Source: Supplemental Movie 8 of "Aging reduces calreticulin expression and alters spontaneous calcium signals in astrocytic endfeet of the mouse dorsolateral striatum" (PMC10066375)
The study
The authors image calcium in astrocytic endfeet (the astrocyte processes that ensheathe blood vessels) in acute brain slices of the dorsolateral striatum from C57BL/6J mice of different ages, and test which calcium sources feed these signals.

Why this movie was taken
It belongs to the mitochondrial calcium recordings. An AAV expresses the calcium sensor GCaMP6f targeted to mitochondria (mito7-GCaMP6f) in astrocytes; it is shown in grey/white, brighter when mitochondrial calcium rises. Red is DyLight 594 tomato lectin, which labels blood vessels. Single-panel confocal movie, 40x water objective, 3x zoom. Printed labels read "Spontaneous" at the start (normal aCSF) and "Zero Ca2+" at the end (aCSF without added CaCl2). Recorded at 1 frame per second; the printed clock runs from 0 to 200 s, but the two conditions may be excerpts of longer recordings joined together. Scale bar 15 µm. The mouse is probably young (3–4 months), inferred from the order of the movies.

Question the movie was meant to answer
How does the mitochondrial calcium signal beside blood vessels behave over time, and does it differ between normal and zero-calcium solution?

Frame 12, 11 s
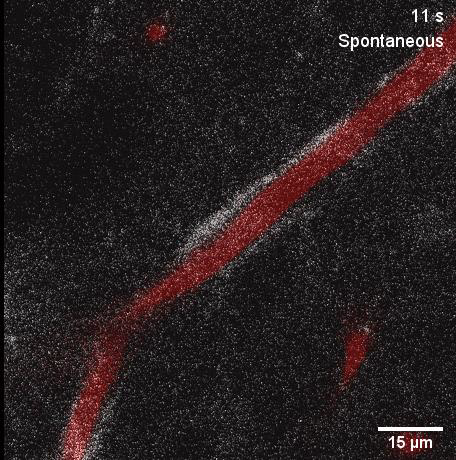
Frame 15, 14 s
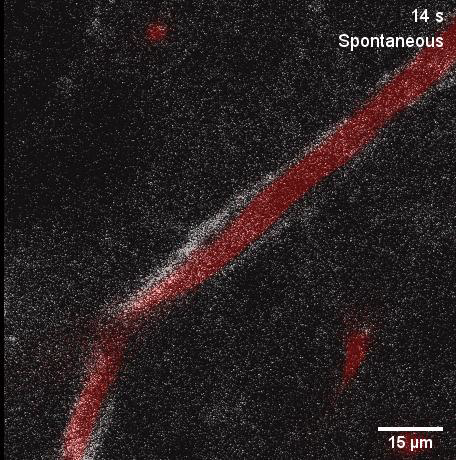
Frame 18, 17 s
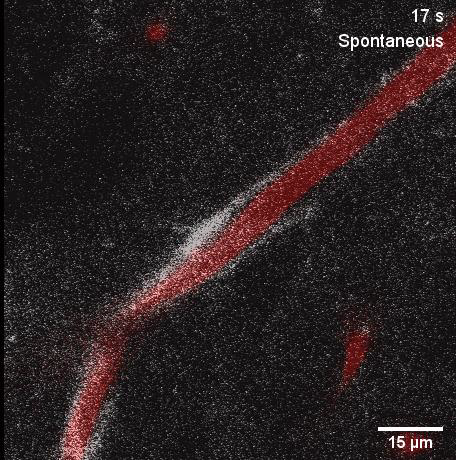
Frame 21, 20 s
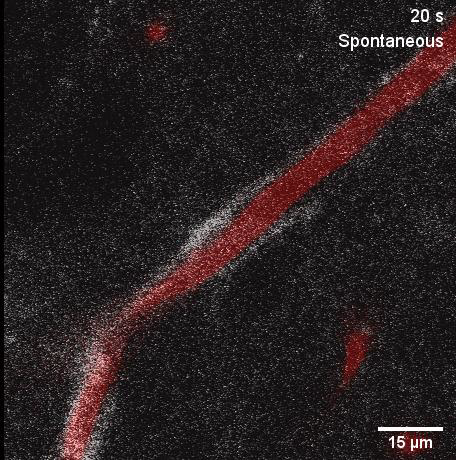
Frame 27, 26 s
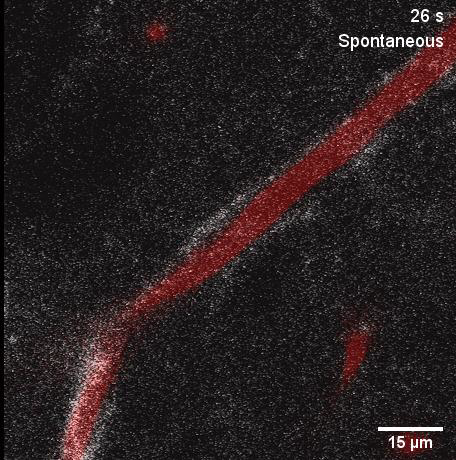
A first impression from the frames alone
All four lower-limb events start at the side away from the bend, and recur about 60 s apart in both solutions. Seen: mito7-GCaMP6f rises in the far part of this limb first and beside the bend last, from about 6-8, 70, 132 and 194 s, with the last event unfinished. The sweep is about 5-6 µm/s in normal aCSF. The onsets are about 60 s apart within each solution, and the near-bend straight segment is quiet before at least the second event. Inference: a fixed initiation site at or beyond the edge of the field, probably an ER release hot spot with slow store refilling, paces this territory without needing added external calcium. There is only one interval per condition, and unknown time is missing at the 100 s join, so the order is firm but the rhythm is not.

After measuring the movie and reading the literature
Vessel-side calcium waves: shared direction, no steady rhythm
Along one stretch of one brain vessel, mitochondrial calcium in the astrocyte lining rose first at the end away from a bend in three of four events, but only one was a clean single wave and the paper's own trace of what appears to be the same spot shows no steady rhythm.

Astrocyte endfeet wrap brain vessels, and their mitochondria take up calcium when the cell releases it. The reader claimed that four events in one vessel limb all begin away from the bend and recur every 60 s in both solutions, driven by a fixed store-release pacemaker outside the field. The deciding tests cannot be run here: the origin is cropped, the full recording is not public, and ER calcium was not imaged on this vessel.

The events are real. The limb rises by about 92%, 87% and 46%, plus an unfinished fourth, while background and vessel stay still. Three of four appear first at the far end. Only the second is a clean front: far end 69-70 s, bend 74 s, 4.9 µm/s. The first has two steps, and the segment past the bend fires at 13 s, before the bend at 17 s. The third, in zero calcium, starts far at 133-134 s, but the far end falls and peaks again, and the timing near the bend is not in order. The neighbour is not wholly quiet either: the right lining at the bend is up 23% just before the second event. The fourth begins 7-18 µm inside the field on the left lining, with no change at the far end and no direction that can be fitted.

The rhythm fails on the paper's data. Fig. 7b is this field, and the top young trace in Fig. 7c appears, by eye, to be this limb; two more traces fit two other parts of the vessel. Over five minutes the large peaks lie 120, 69 and 57 s apart, and the movie shows only the last pair. A splice at 99-100 s means the two solutions cannot be strung together.

A fixed start is weakly supported. Three same-way events could be chance, and in Movie 9 one aging endfoot has events running in both directions. That was the only other movie where the claim could be tested.

Store dependence is the paper's own conclusion: CPA suppresses these events, and zero calcium leaves young frequency unchanged, with residual calcium admitted. Slow refilling as a timer is untested.

What is left beyond print is small: the order of events in one limb, and one mitochondrial front at a speed near the paper's 6.8 µm/s for the membrane sensor in young mice. The full 10 min recording, with the field moved down, would decide whether a favoured entry point exists.

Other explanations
1) A favoured hot spot at or beyond the lower edge. For: 3 of 4 events appear there first. Against: E4; origin cropped; the paper's own arrow is mid-limb. About 15%; a regular 60 s pacer under 5%.
2) Several endfoot compartments firing in sequence instead of one wave. For: E1 two-step, E3 double peak and non-monotonic bend timing, left and right linings differing in E4, bend-side activity near E1-E3. Against: graded 4.9 µm/s front in E2. About 40%; overlaps with the best explanation.
3) Entry from a parent process or soma out of field. For: entry from the image edge; a faint tissue patch right of the limb brightens at 68-70 s before E2. Against: not seen before E1 or E3. Cannot be separated.
4) Invasion from past the bend. For: straight segment before the bend in E1; right lining before or during E2 and E3. Against: the far wall leads the limb in all three. Possible contributor to the bend timing only.
5) Focus, drift or display artefact. Against: flat background, stable vessel. Under 3%.
6) Overlap of walls mimicking spread. Against: order also present in the left lining alone in E2 (71.1 to 74.5 s over 24 µm). Under 5%.

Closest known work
PMC10066375 (source, opened) is nearest: same vessel and limb events, initiation arrow, expanding endfoot waves, ER dependence. Left as new: only the event-by-event order within this one limb (3 of 4 far-first) and one mitochondrial front at 4.9 µm/s. PMC9650392 (opened, passages only): cytosolic transients in cortical endfeet in vivo with age; states that endfoot transients are mostly confined to individual endfeet; no mitochondrial direction in the passages read. Listings only, not opened: PMC4340203 (evoked endfoot calcium in epilepsy), PMC11649242 (spatial threshold for astrocyte calcium spread), PMC11089000 (spread from processes to soma). The group's earlier mito7-GCaMP6f paper (ref. 41) was not found in the open set, so prior report there is untested.

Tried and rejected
Kymographs with walls and lumen pooled and apart; 20/50/80% crossings; sigmoid fits with bootstrap (E3 and E4 fits unreliable as single waves); fixed-threshold onsets; 2D dF/F maps; background, drift and splice checks. E4 half-rise times (far 196.6, bend 198.7 s) would suggest far-first but are biased because its peak is cut off; baseline-referenced profiles were preferred and do not show it. Fig. 8a traces did not match this limb by eye. Kymographs on static spots in Movies 10 and 11 were not interpretable as waves.

